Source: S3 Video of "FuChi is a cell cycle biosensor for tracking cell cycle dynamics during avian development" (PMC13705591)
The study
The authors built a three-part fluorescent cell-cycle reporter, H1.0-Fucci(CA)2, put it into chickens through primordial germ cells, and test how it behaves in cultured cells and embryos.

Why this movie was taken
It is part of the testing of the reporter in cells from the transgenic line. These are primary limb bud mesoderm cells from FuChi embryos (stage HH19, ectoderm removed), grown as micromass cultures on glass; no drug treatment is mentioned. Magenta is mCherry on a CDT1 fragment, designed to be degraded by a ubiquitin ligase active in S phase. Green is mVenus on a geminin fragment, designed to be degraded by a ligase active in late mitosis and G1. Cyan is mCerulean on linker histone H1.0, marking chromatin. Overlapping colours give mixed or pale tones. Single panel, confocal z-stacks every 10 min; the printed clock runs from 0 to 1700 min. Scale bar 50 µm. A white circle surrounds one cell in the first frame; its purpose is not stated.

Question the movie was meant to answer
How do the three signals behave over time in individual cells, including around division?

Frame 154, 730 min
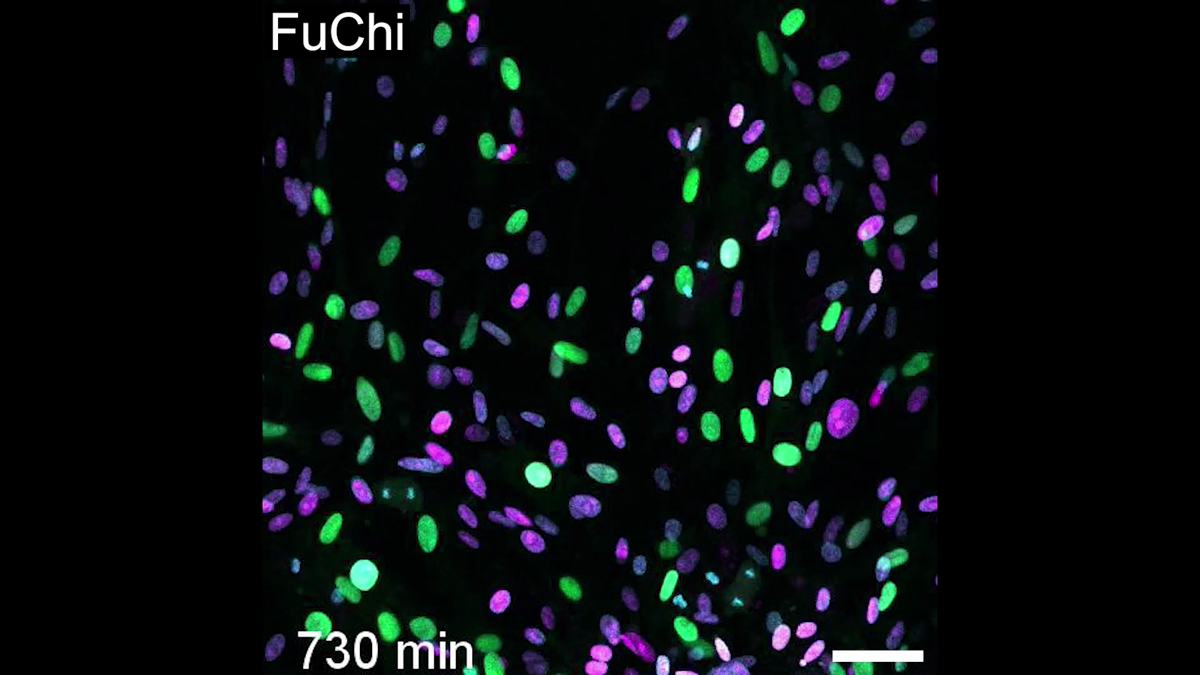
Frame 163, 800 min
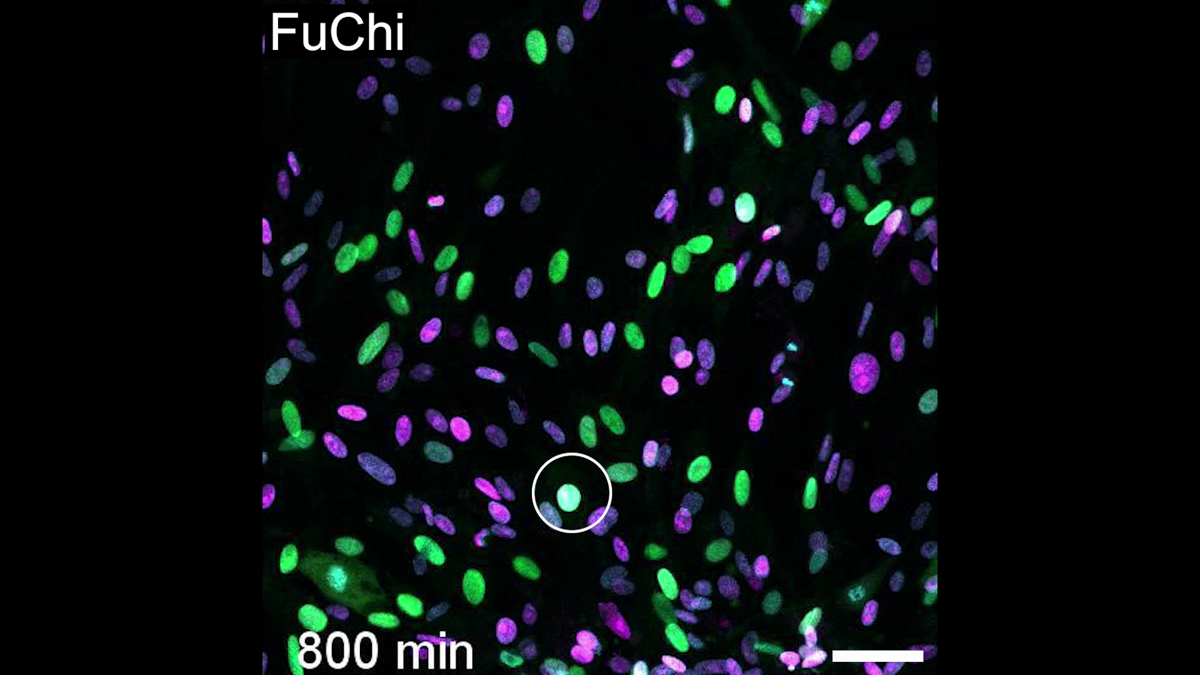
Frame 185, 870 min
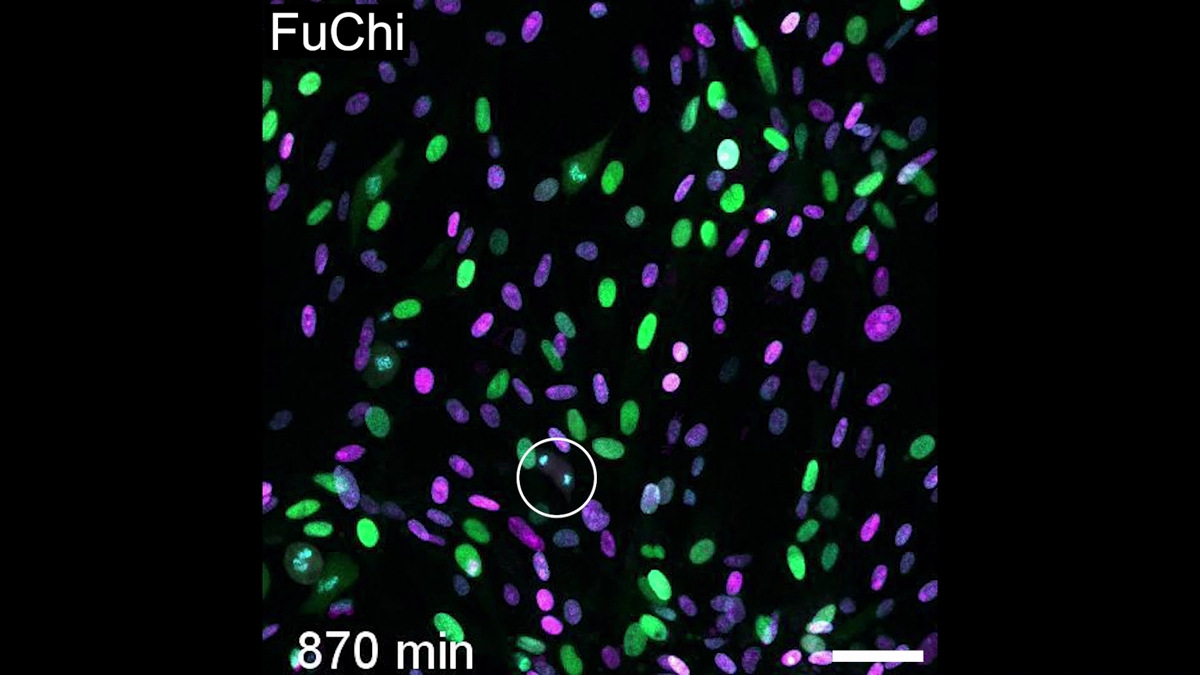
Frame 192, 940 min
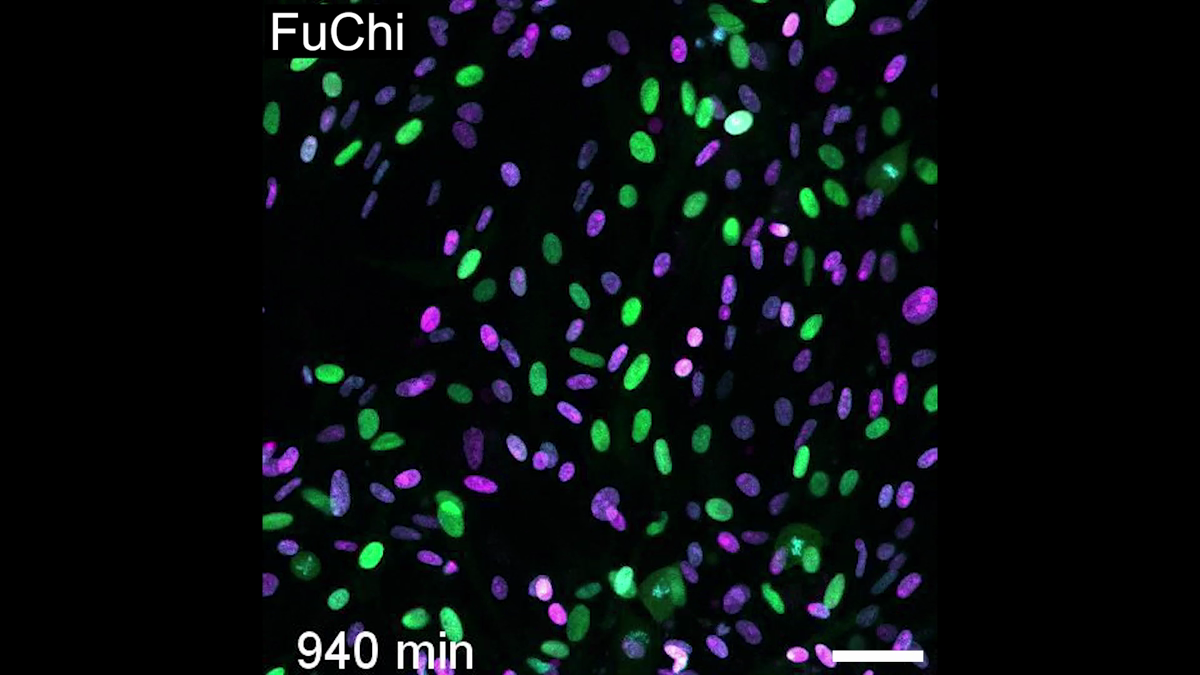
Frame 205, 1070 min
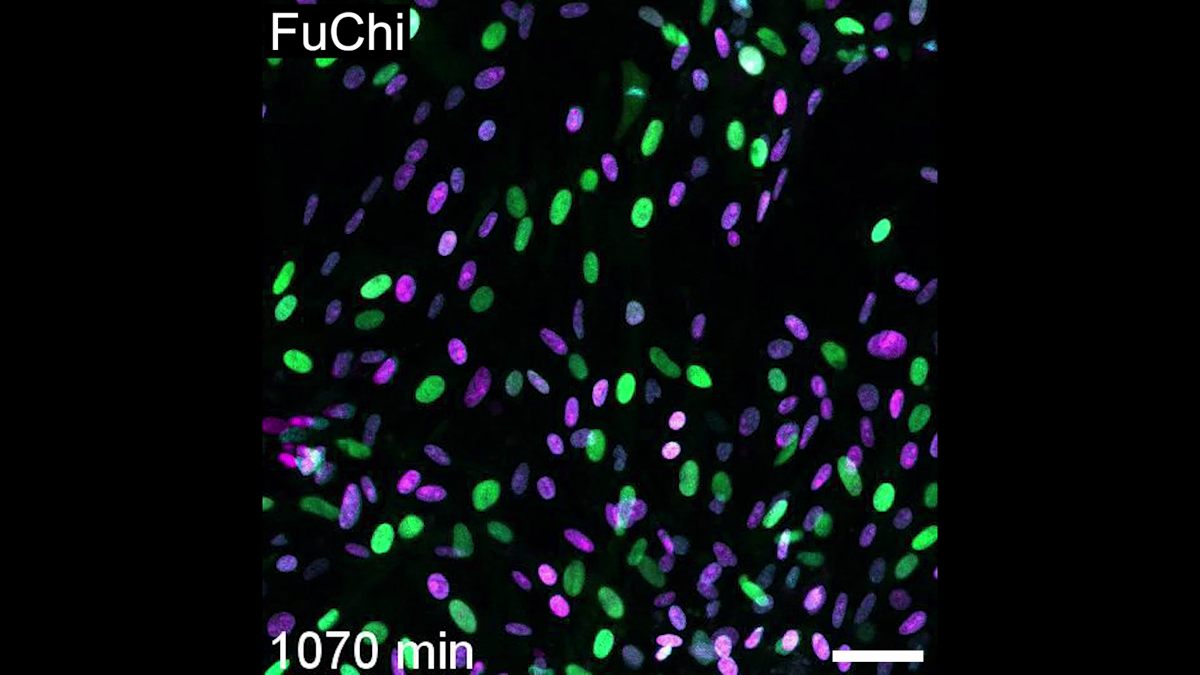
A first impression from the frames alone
CDT1 reporter appears to be inherited through mitosis and re-imported into daughters. Seen: geminin dropped to about a quarter by 870 min, while CDT1 in the cell body was nearly unchanged and showed as a haze. Nuclear CDT1 in the pair then rose to about nine-tenths of the mother's by 910 and levelled off as the haze faded. Inference: a finite surviving pool is imported as envelopes reform, so early G1 signal may report the mother's G2 as much as new synthesis. The amount inherited could set how bright a G1 nucleus starts. Synthesis and bleed-through are not fully excluded.

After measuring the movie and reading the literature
Cell-cycle dye survives division and refills daughter nuclei
When a bright chick cell divides, its magenta reporter spills through the cell while the green one is destroyed, and magenta soon reappears in the daughter nuclei, as the reporter's design predicts; whether the mother's amount sets daughter brightness remains untested.

The tests that would prove inheritance, blocking translation at anaphase or photoconverting the protein in G2, cannot be run here, and the test of a conserved pool came out against it: summed magenta roughly halves in mitosis and climbs back partly after the haze has gone. What follows is narrower.

The observation itself holds. In the circled cell both colours spread through the body when the nucleus breaks down. Between 860 and 870 min green haze falls from 76 to 22 while magenta goes only from 33 to 31. The new nuclei reach 81-93% of the mother's nuclear magenta by 910 min and then level off. The frames are distinct.

In 42 other divisions of the movie, green exceeds magenta at metaphase in all 42, and magenta exceeds green at anaphase in 26. Magenta haze still loses a median 40%, against 91% for green, so the circled cell is a clear example rather than a typical one.

The paper's other movies help most. With the same reporter (S1), daughters are magenta within 20 min in 7 of 7 divisions. With the older reporter, whose CDT1 piece carries the Skp2-sensitive motif (S2), mitotic cells show almost no magenta haze and 0 of 11 divisions with a 10-min reading have such daughters. The fragments, lines and display scaling differ, so this supports survival without proving it. One S1 cell with little haze still gained magenta over an hour, which suggests that synthesis contributes.

Does the mother's amount set daughter brightness? Of 16 high-haze mothers 12 had bright daughters, against 5 of 19 low-haze mothers; 9 of 35 contradict it. The raw correlation is 0.59. Corrected for daughter H1.0 it is 0.36, and without the circled cell 0.30, p=0.09. Shared expression level therefore remains possible, and I lower my confidence in this claim.

Little of this is new. The paper says the fragment persists through G2, M and G1, and S1D Fig shows bright nucleus, dim disc and bright daughters. Main Fig 3, which plots this experiment, could not be opened, so it may show more. Endogenous human Cdt1 is also high in mitosis, with a reported benefit to the next G1. A small practical point remains: Methods call the loss of mCherry-hCDT1 signal at mitosis in embryos a "breakdown"; in this culture movie the circled cell's nuclear drop is first a dispersal. I did not measure embryos.

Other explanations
1) New synthesis in early G1 from the constant CAG promoter. For: pair R climbs after haze is near zero; S1 cell 2 rises with little haze. Against: the focal pair plateaus near the mother's value; SA daughters do not rise comparably in the hour after division, though only 6 of 12 still had a reading at 60 min and one reached 50. The SA fragment, line and display scaling differ, so this is not a clean test. About 15% as the main early source; a contribution is likely.
2) Bleed-through. For: haze R follows haze V (r 0.46) and metaphase chromatin has R about 43 at zero haze. Against: V falls to 0.29 while R holds; SA cells with V 28-67 show R only 3-11. About 3% for the main effect; it does add cyan-linked R to nuclei.
3) Shared expression level makes bright mothers and bright daughters without inheritance. For: daughter H1.0 also follows haze R (rho 0.67), and correction for it cuts the R link. Against: haze V does not predict daughter R. It cannot be excluded as the reason for the correlation, but cannot explain the focal haze or the CA/SA contrast.
4) Projection and compaction: may explain the mitotic dip; cannot explain R and V parting in the same pixels.
5) Repeated or spliced frames: 179-192 are all distinct. Rejected.

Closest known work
Nearest: PMC13705591 (source, opened): same reporter; states that the fragment persists through G2, M and G1 and shows it in S1D. Left as new: only the per-division measurements here, whose stronger reading is not established.
PMC7473519 (opened, passages): endogenous human Cdt1 accumulates from late S, reaches G1-like levels by mitosis, and high mitotic Cdt1 can improve licensing in the next G1. Same carry-over logic; full-length protein, not a reporter.
PMC11564245 (opened, passages): PIP-FUCCI in endothelial cells; Cdt1 reporter returns at S/G2 and is on in G2 and G1. Same degron; no inheritance measure in the passages read.
PMC4370595 (abstract only): Cdt1 begins to accumulate in M phase.
The original Fucci(CA) paper (source reference 11) was searched for and not found, so it is unread.

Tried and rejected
Whole-circle sums were contaminated by neighbours. Automatic daughter linking mostly failed after one or two frames, so daughters were picked by eye, not blind. Cells 0, 11, 34, 51 and 57 are doubtful picks or special cases (11 overlaps a magenta neighbour; 34 appears fused); results are given with and without them, and the focal cell dropped. Cells 13 and 47 had no haze value. Automatic candidates in S2 included many non-dividing pairs; only visible green mitoses were kept. S1/S2 daughters pool any low-green nucleus within 24 px, so single values are noisy. The first S2 run crashed on memory and was repeated. Conservation cannot be tested on a compressed display movie.

